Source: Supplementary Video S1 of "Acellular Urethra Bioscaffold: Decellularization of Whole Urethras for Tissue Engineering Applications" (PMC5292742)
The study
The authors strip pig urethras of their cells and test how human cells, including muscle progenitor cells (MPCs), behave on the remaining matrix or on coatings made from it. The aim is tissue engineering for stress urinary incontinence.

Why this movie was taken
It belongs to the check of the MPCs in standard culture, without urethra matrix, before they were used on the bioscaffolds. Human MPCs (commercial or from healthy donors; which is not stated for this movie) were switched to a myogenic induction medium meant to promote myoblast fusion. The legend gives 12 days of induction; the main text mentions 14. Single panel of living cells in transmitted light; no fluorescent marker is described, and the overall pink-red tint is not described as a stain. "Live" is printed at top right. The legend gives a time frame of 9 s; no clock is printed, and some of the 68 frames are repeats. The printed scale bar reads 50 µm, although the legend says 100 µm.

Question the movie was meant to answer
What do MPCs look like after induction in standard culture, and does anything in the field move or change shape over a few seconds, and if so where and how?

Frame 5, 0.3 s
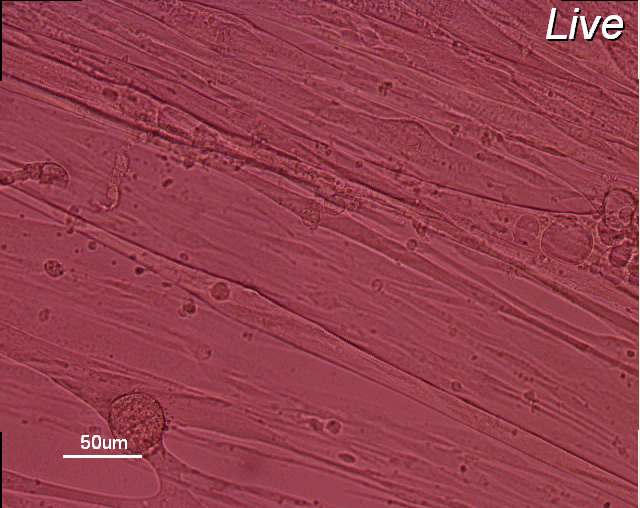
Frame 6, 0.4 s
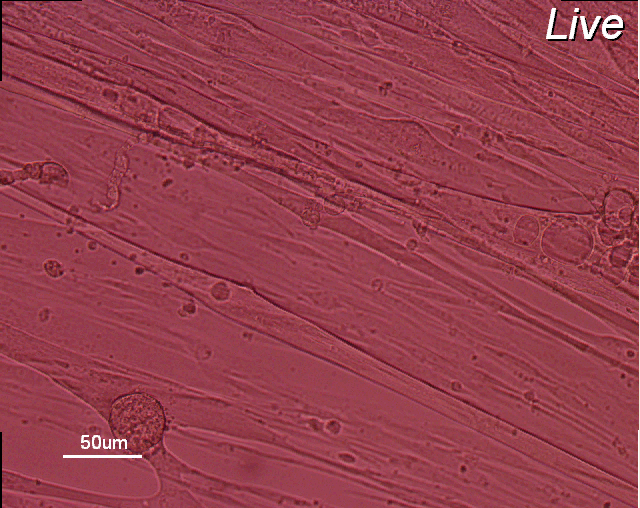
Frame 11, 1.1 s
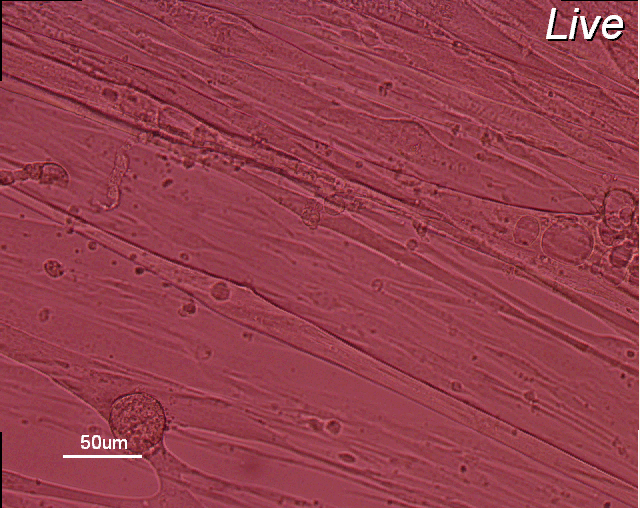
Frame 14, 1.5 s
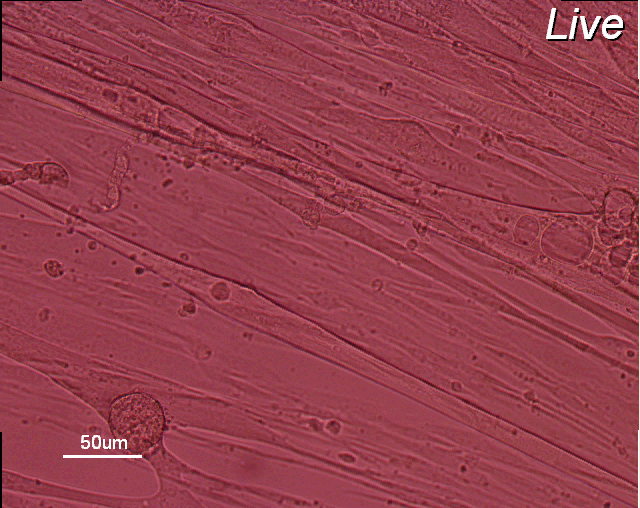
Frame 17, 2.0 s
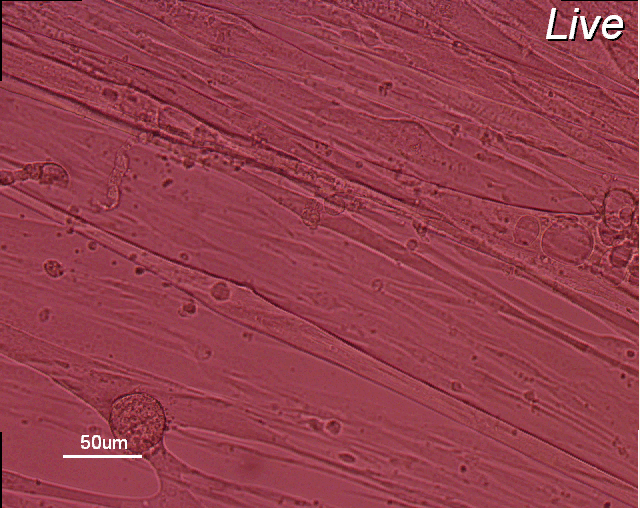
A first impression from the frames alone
Contraction looks polarised: one segment shortens and stretches the rest of the same cell. In every pull the frames show the contents sliding toward the same end, and the kink moves about 1 µm farther than a granule beyond it. A tug on that far end should move the granule at least as far as the kink. Inference: active shortening is concentrated beyond the kink, while the near part acts as a passive spring. This could reflect patchy myofibril assembly, local calcium release or unequal anchorage along a single maturing cell. The displacement difference is small, so the cause is less certain than the direction.

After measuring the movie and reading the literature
One twitching muscle cell shortens unevenly along its length
In all 11 twitches filmed in one cultured human muscle cell, one side of its wide middle shortened while the other side moved along without shortening; whether that other side was really stretched stays uncertain.

Two tests matter, and one came out weak. The claim that one part of the cell shortens is well supported. The claim that it stretches the rest of the same cell is not robust, and no test of mechanism is possible in this unlabelled movie. Everything below concerns one cell in one movie.

The first reader noticed that a kink on a strap-like human myotube moves farther than a granule beyond it. This holds in 9 of 9 strong twitches: the kink moves 6.1-7.7 px and the granule 4.0-5.0 px, a gap of 1.2-1.9 µm at the printed scale. The kink is an outline feature and exaggerates the gap; contents beside it move about 5.1-5.4 px.

The cell overlies still texture, so plain matching in its wide region returns zero. I therefore fitted a still layer and a moving layer. This recovered known synthetic shifts of 2-6 px to within about 0.6 px. Tested twitch by twitch, with the tested twitch left out of the layer estimate, contents at s≈295 led the granule in 10 of 11 twitches, and the granule led contents at s≈465 in 11 of 11. Falling displacement means shortening, here about 0.9%. Width agrees: this part of the cell widens by about 1-2%. An outside tug on the far end would give the opposite gradient, so it is very unlikely.

On the near side, the contents at s≈48 lag those at s≈200 by 1.2 px in 11 of 11 twitches, which would be a stretch of nearly 1%. But a wider measuring band cuts this to 0.7 px, and the lag of s≈112 falls from 0.8 to 0.1 px. Width there hardly changes at s 170-250, though it falls slightly nearer the frame edge. The near side therefore does not visibly shorten; whether it stretches is about even odds. Because it already moves 4.3 px at the frame edge, most of its behaviour is out of view. A passive spring, a weaker active segment, and uniform activation with a loose near end all remain open. Patchy myofibrils and local calcium release are untested.

The source paper says only that the cells contract, and the figures viewed show fixed fibres, stills or counts. Uneven contraction along cultured myotubes is already acknowledged, local contraction stretching the rest of a fibre is shown in frog muscle, and tug-of-war between sarcomeres in heart cells. What remains new is a measured, repeated pattern in one spontaneously beating human myotube.

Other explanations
1. Tug from outside the far end: predicts displacement growing toward that end. Against: it falls in 10-11 of 11 twitches. About 4%.
2. Uniform activation with unequal anchorage (far end held, near end loose): predicts displacement still rising to the left. Against: s≈48 lags s≈200-212 by 0.7-1.2 px, and near width does not rise. For: the lag is small and band-dependent, and s≈112 v s≈212 is only 0.11 px. About 30%.
3. Whole cell active, near segment weaker or more compliant: same movement as the best explanation; cannot be separated here. About 40%.
4. Patchy myofibrils or local calcium release: causes, untested.
5. Image artefact: drift of at most 0.5 px removed, repeats removed, debris and background still. The granule's ring changes contrast, so focus may cost about 1 px, but other contents and width agree on shortening. About 5%.
6. Outline effect at the kink: partly true, it exaggerates the gap by about 1-1.5 px; the map from contents does not use the kink position except to scale twitch size, and the per-twitch fit does not force that scaling on the tested frame.

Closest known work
Nearest: PMC10427763 (passages read), particle image velocimetry of single cultured myotubes; its methods mention "the heterogeneity of contraction along the muscle cell" and so use nuclei as reference points. Same: uneven contraction along a cultured myotube. Differs: light-driven ChR2 myotubes; no segment-by-segment strain map in the passages read.
PMC12143780 (passages read): frog sartorius fibres; early local contraction stretches the rest of the fibre, read from surface particles. Differs: adult, nerve-driven, a brief wave after which the stretched part shortens.
PMC13574337 (passages read): sarcomeres in human iPSC cardiomyocytes in tug-of-war. Differs: heart cells, micrometre scale, largely random between beats.
PMC5095645 (passages read): spontaneous contraction and action potentials in rat myotubes; no strain in the passages read.
PMC9299844 (opening of abstract only): cardiomyocyte sheets on rigid plastic.
Left as new: only the measured, repeated pattern in one spontaneously beating human myotube.

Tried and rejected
Small-shift tracking aliased and gave wrong-signed granule motion. Difference-image autocorrelation was too noisy for most positions. A template reading of +8 px at s≈650 came from an oblique line, possibly an underlying cell, and the two-layer fit did not support it. Direct matching of contents at s≈325 and 333-348 gave small or inconsistent values. The s≈358 pooled value (3.9 px) dips out of order. Checks stopped on code errors; the neighbour map failed in a check and was redone in a check: other strands move partly in time with this cell, coupling not analysed. Timing between segments not measured.

